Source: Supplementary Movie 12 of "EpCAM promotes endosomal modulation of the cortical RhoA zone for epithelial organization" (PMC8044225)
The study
The authors deplete the epithelial transmembrane protein EpCAM in human Caco2 intestinal epithelial cells, plate them as single cells on collagen, and test what EpCAM does in cell shape, actomyosin organisation and RhoA signalling.

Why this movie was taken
It is a close-up of a Caco2 cell with EPCAM knocked down by shRNA (shEPCAM); comparable movies show control cells. Red is AHPH-mCherry, a location biosensor derived from anillin that binds GTP-loaded (active) RhoA. Green is EHD1-GFP, which marks compartments of the fast endocytic recycling pathway. Single panel, two-colour overlay, spinning-disc confocal, one image per second. The printed clock runs from 00:00 to 01:00 (min:s, 61 frames); the supplement describes a 30 s close-up, so the stated length does not match, but the file order and small field fit Movie 12. Scale bar 4 µm.

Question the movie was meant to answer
How do the active-RhoA probe and EHD1-positive compartments move and relate to each other over time when EpCAM is depleted?

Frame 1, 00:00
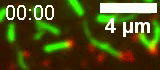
EHD1 is a dynamin-like ATPase that assembles on tubular recycling endosomes and helps shape and cut them, so that carriers can return internalised cargo to the plasma membrane. RhoA, when GTP-loaded and membrane-bound, drives actomyosin contraction through ROCK and formins, so where it is delivered and switched on helps decide where a cell contracts. The experiment asks whether active RhoA travels with this recycling membrane, and what happens to that partnership without EpCAM.

At the start, the EHD1 compartments in this EpCAM-depleted cell are mainly tubules, from straight rods up to about 2 µm long to a curved, possibly branched network. The AHPH probe is confined to discrete patches, mostly well under 1 µm, rather than coating the tubules. Several patches sit at tubule ends: one caps a short rod, a larger one abuts the tip of the longest curved tubule, and two more mark a V-shaped tubule, one at its bend and one at the end of an arm. Other patches have no obvious EHD1 partner, and many tubules lack probe, so the association is partial. The caps could be RhoA-rich endosomal subdomains or separate compartments docked at the tips; shared movement would favour attachment. AHPH's PH domain may also bind phosphoinositides, and EHD1-GFP expression may itself promote tubulation.

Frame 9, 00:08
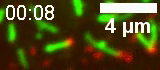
The EHD1 network is breaking into shorter pieces while its active-RhoA caps hold on. At 00:01–00:02 the long curved tubule's thin neck reaches the tip of the thick rod above it as a continuous strand, while the rod swings about 13° more upright. Within the next second the neck is gone, and by 00:03 the tubule's free end lies nearly 1 µm back and a bulge midway along it is more distinct. This fits scission of a stretched neck followed by recoil, although release of a docked tip or loss from the focal plane could look similar. On purified membrane tubes, EHD1 coats bulge the membrane, thin the stretches between and can cut them [PMC6281616], but its presence here does not show that it made this cut. More slowly, the branched tubule's short arm thins at its base, leaving an almost separate punctum by 00:08.

AHPH marks neither of these break sites. Its caps stay on the short rod, the long tubule's tip and the V bend as these shift slightly, which favours attachment. Another patch, beside the lower-left tubule, separates from it by 00:03, so some contacts are loose or incidental.

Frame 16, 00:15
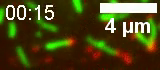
The recycling tubules enter a quieter phase, with active RhoA still held at the same ends. The short rod, the long tubule and the V bend all keep their AHPH caps as they shift slightly, strengthening the case for stable attachment over docking by chance. On the long tubule, AHPH forms an elongated domain of about 1 µm that continues from the tip, with only a narrow overlap with EHD1. This suggests adjoining membrane domains, or two linked compartments, rather than one uniformly mixed membrane. Its outer end bends while the junction holds.

The long tubule straightens and its visible EHD1 length falls by about 0.4 µm, mostly at the free end, so it is still drawing in after the break, or that end is leaving focus. The thick rod that met its neck flicks by about 30° at 00:10 and returns a second later, turning about an end that carries no AHPH. A pivoting tubule end therefore does not need the probe.

The faint bridge to the branched tubule's punctum fades, with no AHPH at the site. The punctum barely moves, so fission is plausible, but an unresolved tether could remain. Active RhoA remains only partly associated with EHD1 membrane.

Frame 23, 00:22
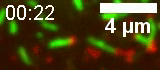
The recycling tubules stay mostly intact while the active-RhoA domains at their ends change shape, so these contacts are persistent but not rigid. On the long tubule, the AHPH domain begins to stretch by 00:17 into a narrow link with a bulky outer patch. By 00:22 the patch has widened and the link still reaches the EHD1 tip. A deformable RhoA-bearing membrane is the simplest reading, although an adjacent compartment pulled by motors or actin would look similar.

The short rod shrinks slightly, by about 0.2 µm, with its uncapped end moving inward while the capped end barely moves. Its cap may act as an anchor, or the free end may be tilting out of focus. At the V bend, AHPH now extends beyond EHD1 with less overlap, again suggesting neighbouring domains. The two patches below the long tubule blend into one, by clustering or fusion, without joining it.

No bridge to the branched tubule's punctum returns, which strengthens the case for separation.

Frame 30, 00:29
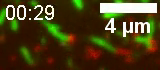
The short rod's active-RhoA end behaves as a hinge. The rod holds its orientation through 00:28, then within one second swings by roughly 50°, carrying its uncapped end more than 1 µm while the AHPH cap shifts only about 0.1 µm. This supports the earlier idea that the capped end is anchored, and shows that the rod can turn without losing its cap. Actin near active RhoA could provide the hold, though actin is not labelled, and another rod has pivoted without a cap. A displacement of over 1 µm in a second is within reach of microtubule motors; release of stored tension is another possibility. The rod now overlaps the remaining branched tubule, whose end still shows as a shoulder. This could be contact, crossing or the start of fusion, and one frame cannot decide.

On the long tubule, AHPH in the domain falls by about 40% while the link stays at the EHD1 tip. The cap and the unpartnered patch change little, so bleaching is not the cause: active RhoA may be dispersing there, or that membrane may be leaving focus. The V-shaped tubule also remodels. Its free arm swings round and the junction between the arms pulls back from the AHPH-marked bend, which keeps its probe.

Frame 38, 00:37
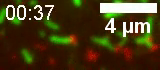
The capped rod's encounter with the branched tubule ends without lasting fusion, and the rod begins to swing back. By 00:30 the two are distinct, joined at most by a faint EHD1 bridge that persists to 00:34 and is gone by 00:36. The rod leaves bent, then straightens as its tilt falls from about 30° to 5° on the far side of level, so it has reversed most of the fast swing without yet regaining its original tilt. A brief tether holding the free end would explain the bend and the delay, though blur between close membranes could mimic the bridge. The AHPH cap stays within about 0.1 µm, strengthening the anchored-hinge reading.

The long tubule continues to shorten, its midway bulge grows into a short side arm from about 00:33, and its AHPH domain resolves by 00:36–00:37 into a small patch at the tip and an outer patch. The probe lost from this domain does not return: its total stays about 40% below the level at 00:22, so it has rearranged rather than recovered. A faint EHD1 strand now reaches the tip patch, possibly a second tubule sharing that site. The former V becomes three-armed, with AHPH at the tip of the short new arm and, more weakly, at the junction. Active-RhoA domains can therefore remodel while keeping tubule contact.

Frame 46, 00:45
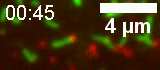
The capped rod completes its return, pivoting slowly about its active-RhoA end. It passes through level at about 00:39–00:42, and its free end travels about 0.4 µm, mostly after 00:42, bringing the rod back to a tilt of about 18°, close to its tilt before the fast swing. The AHPH cap moves little. One contact thus withstands a fast swing and a slow return, as expected of an anchor; elastic recoil of the tethering network, motors or cytoplasmic flow could bring the free end back.

The EHD1 punctum beside the branched tubule, probably the piece that separated earlier, hops about 0.25 µm between 00:40 and 00:41 while the tubule stays put, which confirms they are no longer joined. It reaches an AHPH patch at 00:41 and is gone by 00:42. It could have fused, shed EHD1 or left focus; the patch shows no lasting EHD1 signal.

AHPH domains also remodel. The long tubule's tip and outer patches rejoin by 00:44–00:45, and weak AHPH appears on the EHD1 membrane itself, at the side arm, so the probe is not limited to tubule ends. On the former V, the AHPH at the junction fades, leaving the domain at the tip. The lower-left tubule becomes bent without any AHPH on it, so active RhoA is not needed at every reshaping site.

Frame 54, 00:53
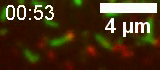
The capped rod overshoots and settles while its active-RhoA end holds. At 00:46 its tilt jumps from about 18° to 31°, and a second later it is back near 20°, where it stays to 00:53. The cap moves little during the jump and then shifts with the rod by about 0.2 µm: the anchor can drift, but the attachment holds. A brief pull followed by elastic return would explain this.

The long tubule straightens, turns by about 12° and becomes roughly 0.2 µm shorter, with its free end drawing in around 00:48 while the AHPH-contacting tip barely moves. Falling membrane tension or loss of a pull at the free end could explain it, as could part of that end tilting out of focus. Weak AHPH persists along the middle of this tubule, so some active RhoA, or another ligand of the probe, shares its EHD1 membrane. The second EHD1 strand fades almost completely from about 00:48 while AHPH persists, through withdrawal, EHD1 loss or defocus.

A faint EHD1 spot returns beside the AHPH patch where the punctum vanished, from about 00:48. Refocusing of that punctum is the simplest reading, although a new arrival is possible. On the former V, one arm dims and AHPH overlap reappears by 00:52. The unpartnered patch below the long tubule becomes more compact.

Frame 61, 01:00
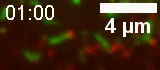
The active-RhoA membrane on the long recycling tubule divides again while its contact with the tubule holds. The AHPH domain, one mass at 00:53, becomes an arch by 00:55–00:56. By 01:00 it is two patches: one still abuts the EHD1 tip and has become the brighter, the other lies about 0.8 µm farther out. As these patches have split and rejoined before, they probably belong to a flexible membrane or cluster, so this need not be fission. The tubule itself keeps its length but turns by nearly 10° more, with the AHPH patch following its tip.

The capped rod keeps its tilt and its cap. On the former V, the AHPH patch shifts inward by about 0.3 µm but stays at the EHD1 end. The unpartnered patch spreads from compact to elongated and loses about half its peak signal, more than the cap does, so bleaching alone does not explain it; dispersal or defocus would. The AHPH-free lower-left tubule flattens its bend, and the branched tubule fades from view.

Over the minute, active RhoA mostly adjoins selected tubule ends through pivoting and remodelling, with only weak overlap on the long tubule's EHD1 membrane. This suggests a durable but partial physical link; whether EpCAM loss alters it requires comparison with control cells.

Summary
EHD1 shapes recycling membrane into tubules that can be cut into carriers. GTP-loaded RhoA on such membrane could be delivered to, or signal at, particular sites. In this EpCAM-depleted cell, AHPH mostly marks patches next to selected tubule ends. Between 00:02 and 00:03 the long tubule lost its thin neck, probably by scission, and by about 00:10 a punctum had separated from the branched tubule; neither site carried AHPH. The capped rod swung by about 50° at 00:29, touched or crossed the branched tubule, and separated without lasting fusion. It swung back by 00:45, overshot to 31° at 00:46 and settled near 20°. Its cap held throughout. After the break the long tubule shortened gradually, from almost 3 µm to about 1.5 µm by 00:53, while its AHPH domain lost about 40% of its signal (00:22–00:28), split, rejoined by 00:45 and split again by 01:00. Most structures drifted together by about 0.5 µm, so only movement relative to neighbours is informative. EHD1 signal more than halved, probably largely by bleaching, so late losses need caution.

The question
The movie answers this partly. Active-RhoA patches and EHD1 tubules stay paired at the capped rod (00:00, 00:15, 00:29, 00:45, 01:00) and the long tubule, whose nearest AHPH follows its retreating tip. The V becomes three-armed by 00:37, with AHPH kept at its tip. The pairs move together, but AHPH mainly adjoins EHD1; weak overlap appears on the long tubule's body only from about 00:44. Other AHPH patches have no clear partner, and the lower-left tubule bends without any. No RhoA-bearing carrier travels far: tracked patches move about 0.6 µm in a minute, much of it shared drift. In the paper's control close-up (Supplementary Movie 10), by contrast, one AHPH carrier covers about 5 µm in 9 s and briefly meets EHD1 puncta on the way. This fits reduced carrier mobility without EpCAM, but one chosen field per condition cannot prove it.

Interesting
First, the RhoA-bearing end behaves as a pivot (00:28–00:47). Local actomyosin could tether it. However, the thick rod near the long tubule flicked by about 30° about an end without AHPH (00:10), so the probe is not required for a pivot. I am fairly sure of the pivot, but unsure of the cause. Labelling actin and microtubules, then applying latrunculin, nocodazole or a ROCK inhibitor, would test it.

Second, the AHPH domain beyond the long tubule stretches, divides and rejoins while its border with EHD1 persists. This could be one membrane with two domains, or two docked compartments. I am confident of the border, but not of continuity. Correlative electron microscopy would decide, and an AHPH mutant that cannot bind RhoA would check probe specificity.

Third, active RhoA may be stationed rather than shipped in depleted cells. In the whole-cell view (Supplementary Movie 11) AHPH patches and some EHD1 rods share a band set back from the convex edge, whereas the control cell (Supplementary Movie 9) gathers much of its AHPH near a central EHD1 cluster. With one cell each, confidence is low. Tracking AHPH carriers across many control, depleted and rescued cells would test this.

